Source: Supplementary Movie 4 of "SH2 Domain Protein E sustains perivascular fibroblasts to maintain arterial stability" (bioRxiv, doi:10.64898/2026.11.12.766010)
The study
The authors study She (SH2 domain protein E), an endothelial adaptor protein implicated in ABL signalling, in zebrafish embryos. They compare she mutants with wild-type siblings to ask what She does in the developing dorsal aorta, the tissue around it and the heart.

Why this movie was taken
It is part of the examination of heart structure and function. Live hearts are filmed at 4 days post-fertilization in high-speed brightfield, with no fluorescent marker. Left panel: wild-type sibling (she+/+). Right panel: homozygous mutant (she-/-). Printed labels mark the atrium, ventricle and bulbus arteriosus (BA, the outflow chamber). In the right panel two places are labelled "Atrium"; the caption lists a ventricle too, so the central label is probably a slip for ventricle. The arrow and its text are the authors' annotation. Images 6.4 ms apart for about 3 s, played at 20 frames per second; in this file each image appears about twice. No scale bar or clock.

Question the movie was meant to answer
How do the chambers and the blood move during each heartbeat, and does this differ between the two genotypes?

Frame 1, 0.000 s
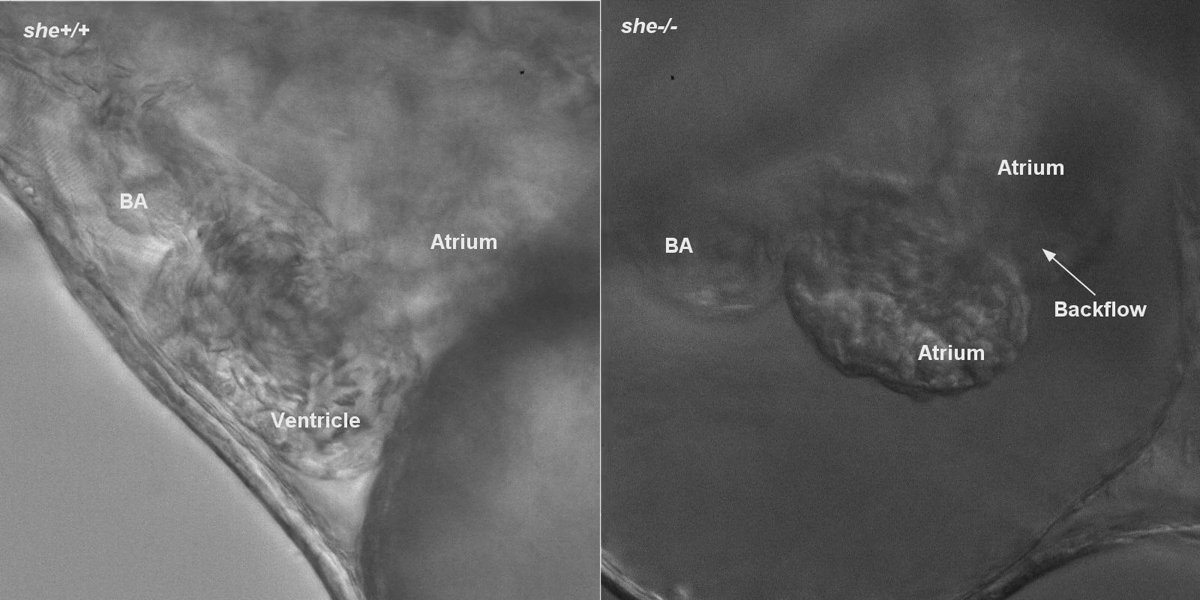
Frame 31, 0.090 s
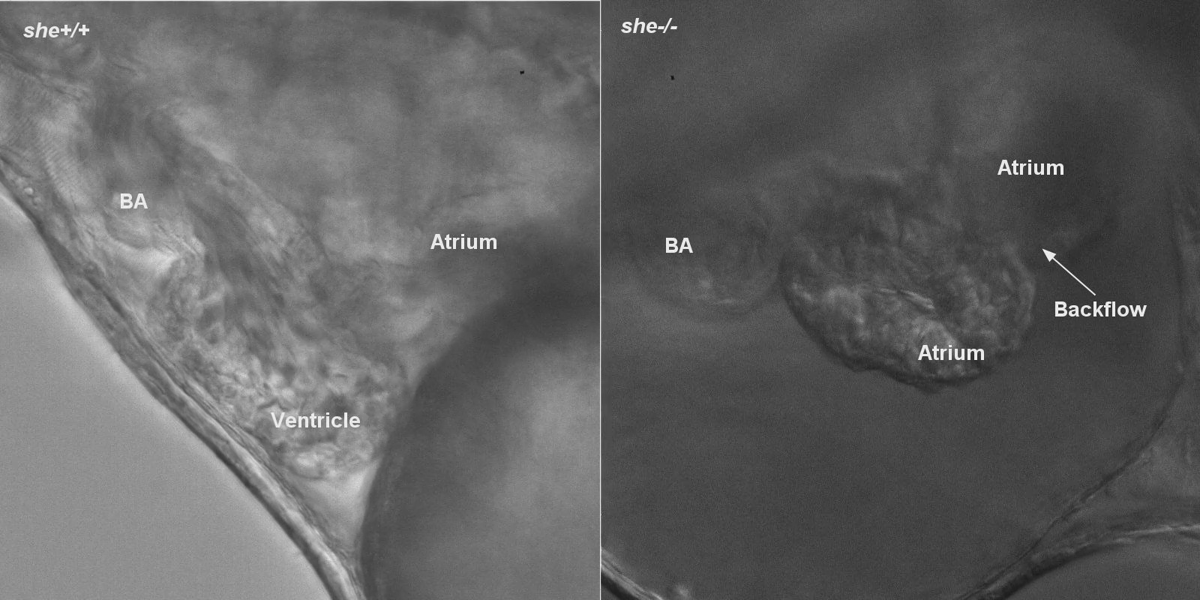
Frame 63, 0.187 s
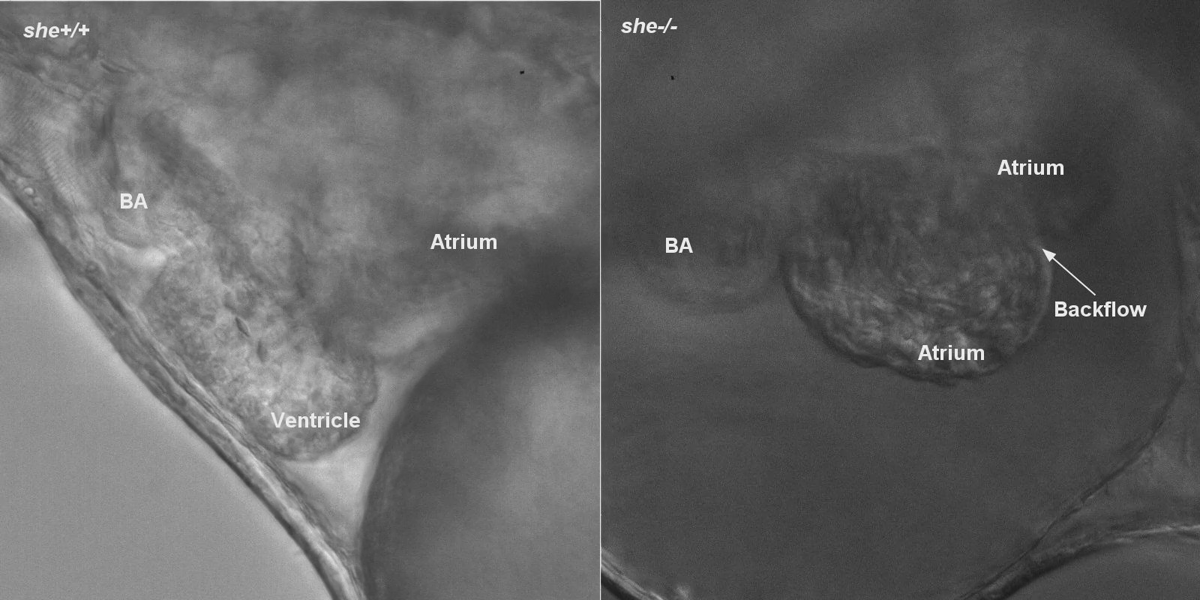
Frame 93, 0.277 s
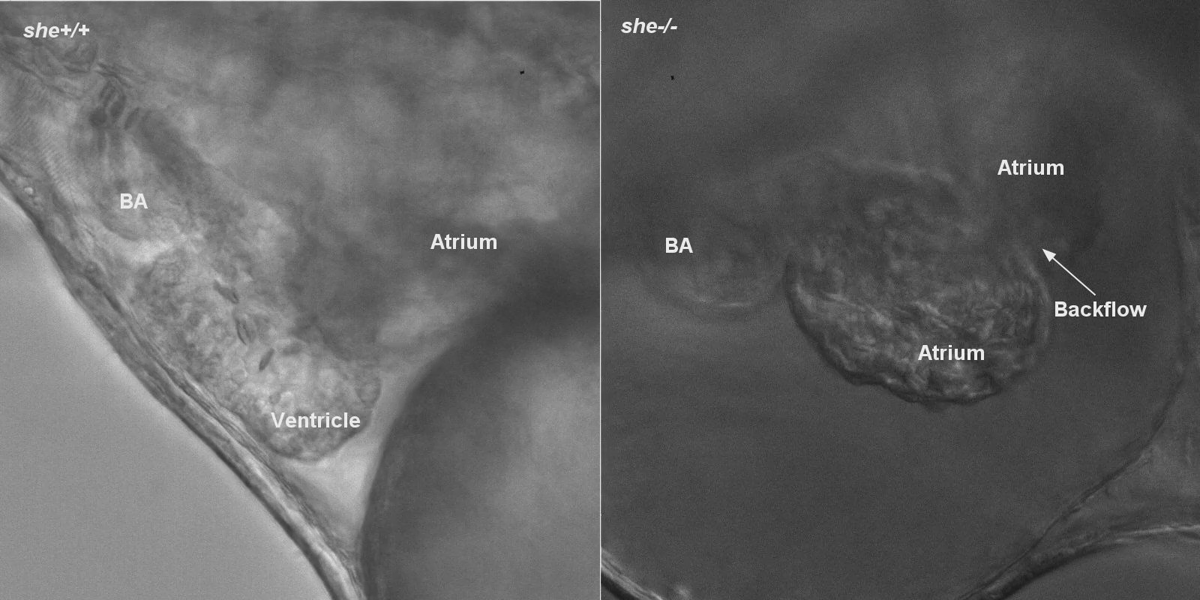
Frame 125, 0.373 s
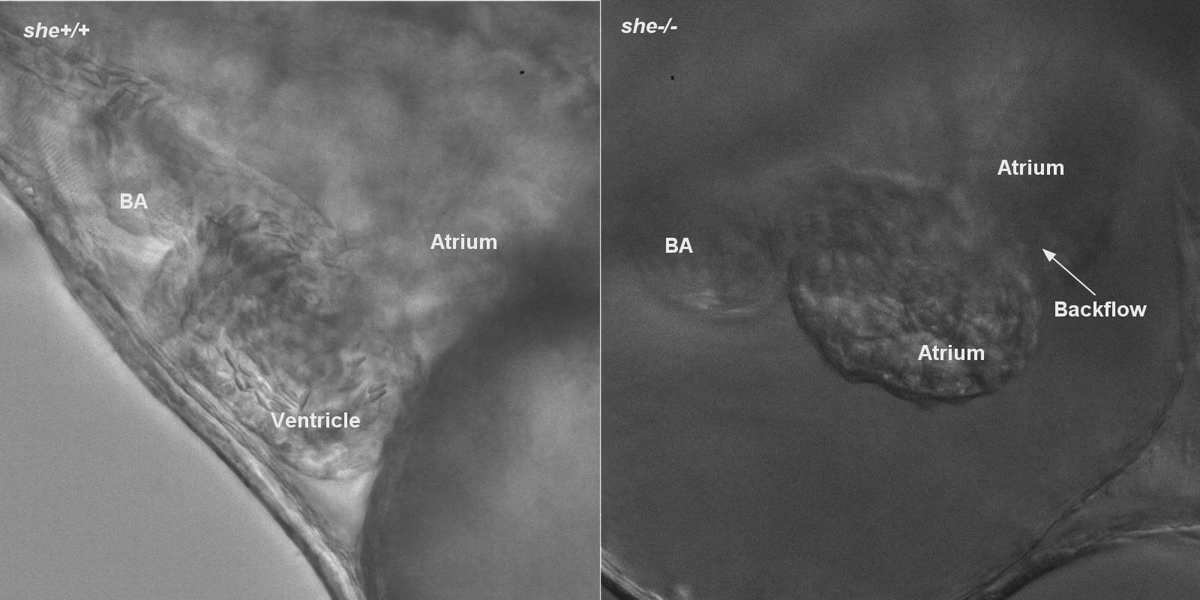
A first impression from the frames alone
Mutant reflux starts in mid-to-late contraction, after forward ejection has begun, on every beat. Seen: erythrocytes stream into the BA at about 0.22-0.35 s. They turn toward the junction at about 0.34-0.47 s while the chamber still narrows, and the order repeats every ~0.42 s. Inference: an inlet that simply stayed open should leak from the first rise in ventricular pressure, so something may hold it at first. The contracted atrium or canal could clamp the inlet until it relaxes, after which weak leaflets give way; rising outflow pressure could also redirect the stroke. The authors mark backflow, but the background does not explain its phase.

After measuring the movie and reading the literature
Mutant heart's blood reverses halfway through each squeeze
In one zebrafish embryo lacking the She protein, blood near the exit of the heart's main pump turned back toward the entrance about 0.16 s after it began to leave, while the pump was still shrinking, in all seven beats measured; one sibling's heart showed little reversal there.

What was not tested comes first. The atrioventricular canal and the outflow neck are out of focus, so blood entering the atrium is inferred; and this is one mutant and one sibling.

Within that limit the first reader's order is correct. In the outlet half of the mutant ventricle, cells begin streaming toward the bulbus at phase 0.516 and turn back toward the atrioventricular side at 0.899, about 160 ms later, in 7 of 7 beats. The right wall keeps moving inward until 1.08, and about half the visible narrowing remains at reversal in 6 of 6 complete beats. The reversed excursion is about 70% of the forward one, again 6 of 6. The sibling's outlet half moves 3-8 px backward against 86-107 px forward in 7 of 7 beats, although its inlet half does show brief inlet-ward motion. Optical flow, cross-correlation and raw kymographs agree on direction.

One part of the description changes. The turn is not a switch but a divide travelling from the atrioventricular end toward the outlet between phases 0.70 and 0.87 in 7 of 7 beats. Weak inlet-ward motion beside the junction starts at 0.62, near the start of inward wall motion, but is no faster than wall motion. An early small leak is therefore neither shown nor excluded.

On mechanism, a contracted atrium holding the inlet shut is unlikely, because its wall is already expanding 217 ms before the outlet turn. A clamp by the canal or leaflets remains open. The favoured reading is a stroke shared between two exits that shifts toward a leaky inlet as outflow wanes. Bulbus recoil precedes the outlet turn, but it follows the mid-chamber turn in 7 of 7 beats, so it does not start the reversal. Two further results weigh against a simple account: beside the canal, measured motion during the strongest reversal is near zero or slightly opposite, and Supplementary Movie 3, a slow recording, shows no obvious regurgitant column.

The paper scores backflow as present or absent and places it 'during ventricular systole'; onset within systole was not found in what was read. Reversing flow in young fish hearts, its rise with afterload or valve-cell loss, and reversal near the end of outflow in medaka are published. What is left is a timing detail of a reported defect in one embryo: useful for choosing the next recording, modest as new biology.

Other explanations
1. Clamp by the contracted ATRIUM: about 0.05. The atrial wall already expands from 0.380, 217 ms before outlet reversal and about 170 ms before the mid-chamber turn, in 7 of 7 beats. Only the in-view wall was measured.
2. Clamp by the AV CANAL or leaflets that first seal and then give way: about 0.25. Untested; the canal is out of focus. The weak early inlet-ward drift does not prove an early leak.
3. BA-to-ventricle backflow feeding the reversed stream, alone or added: about 0.15. For: the reversed stream begins near the outlet with about 70% of the forward excursion; BA recoil precedes outlet reversal in 7 of 7 beats. Against: the mid-chamber turn precedes BA recoil in 7 of 7, and no reversed stream is resolved in the neck, though focus there is poor.
4. Recirculation or out-of-plane swirl that never crosses the canal: about 0.12 as sole cause. For: canal motion near zero or slightly opposite. Against: no in-plane return stream in the phase maps. Depth unseen.
5. Artefact or aliased direction: under 0.03. PIV, optical flow and kymographs agree; background null.

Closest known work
Nearest opened: PMC11346936 (passages), medaka micro-PIV: near the end of ventricular outflow (0.9 Tsys) a negative outflow pressure drop with BA-to-ventricle retrograde flow at 13 dpf; AV retrograde flow near the end of filling. Same: reversal as outflow ends. Differs: species, normal development, later in systole.
PMC2773122 (passages): zebrafish 36-58 hpf AV flow direction through the cycle and retrograde flow fraction. Same: reversal as a timed part of each beat. Differs: normal immature hearts.
PMC8779957 (passages): vasopressin-raised afterload raises AV retrograde fraction about threefold at 56 hpf. Differs: drug, stage; no within-systole onset in passages read.
PMC6831700 (passages): larval valve-cell ablation raises the retrograde fraction 4.9-fold. Differs: ablation.
PMC10798624 (passages): earlier she paper; no cardiac backflow in passages read.
Bulk et al. 2016 J Biomech on AV retrograde flow: seen only in a reference list, not opened; may contain the timing.
Left as new: the mid-contraction timing and moving divide in one she mutant.

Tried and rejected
Threshold edge tracking of BA and atrial walls jumped between edges; replaced by flow-based wall motion and kymographs. PIV beyond s about 290 px locked onto the printed labels and was discarded. Movie 3 first folded at about 3.53 images, an alias; the mutant refolds at 6.649 images, about 412 ms at 62 ms spacing, consistent with Movie 4. Its WT period is close to 7 images, so folding samples few phases. BA-neck velocity was too weak and irregular to judge outflow backflow. BA recoil as the trigger of the whole reversal was dropped: it follows the mid-chamber turn. Junction motion was not corrected for whole-heart movement.

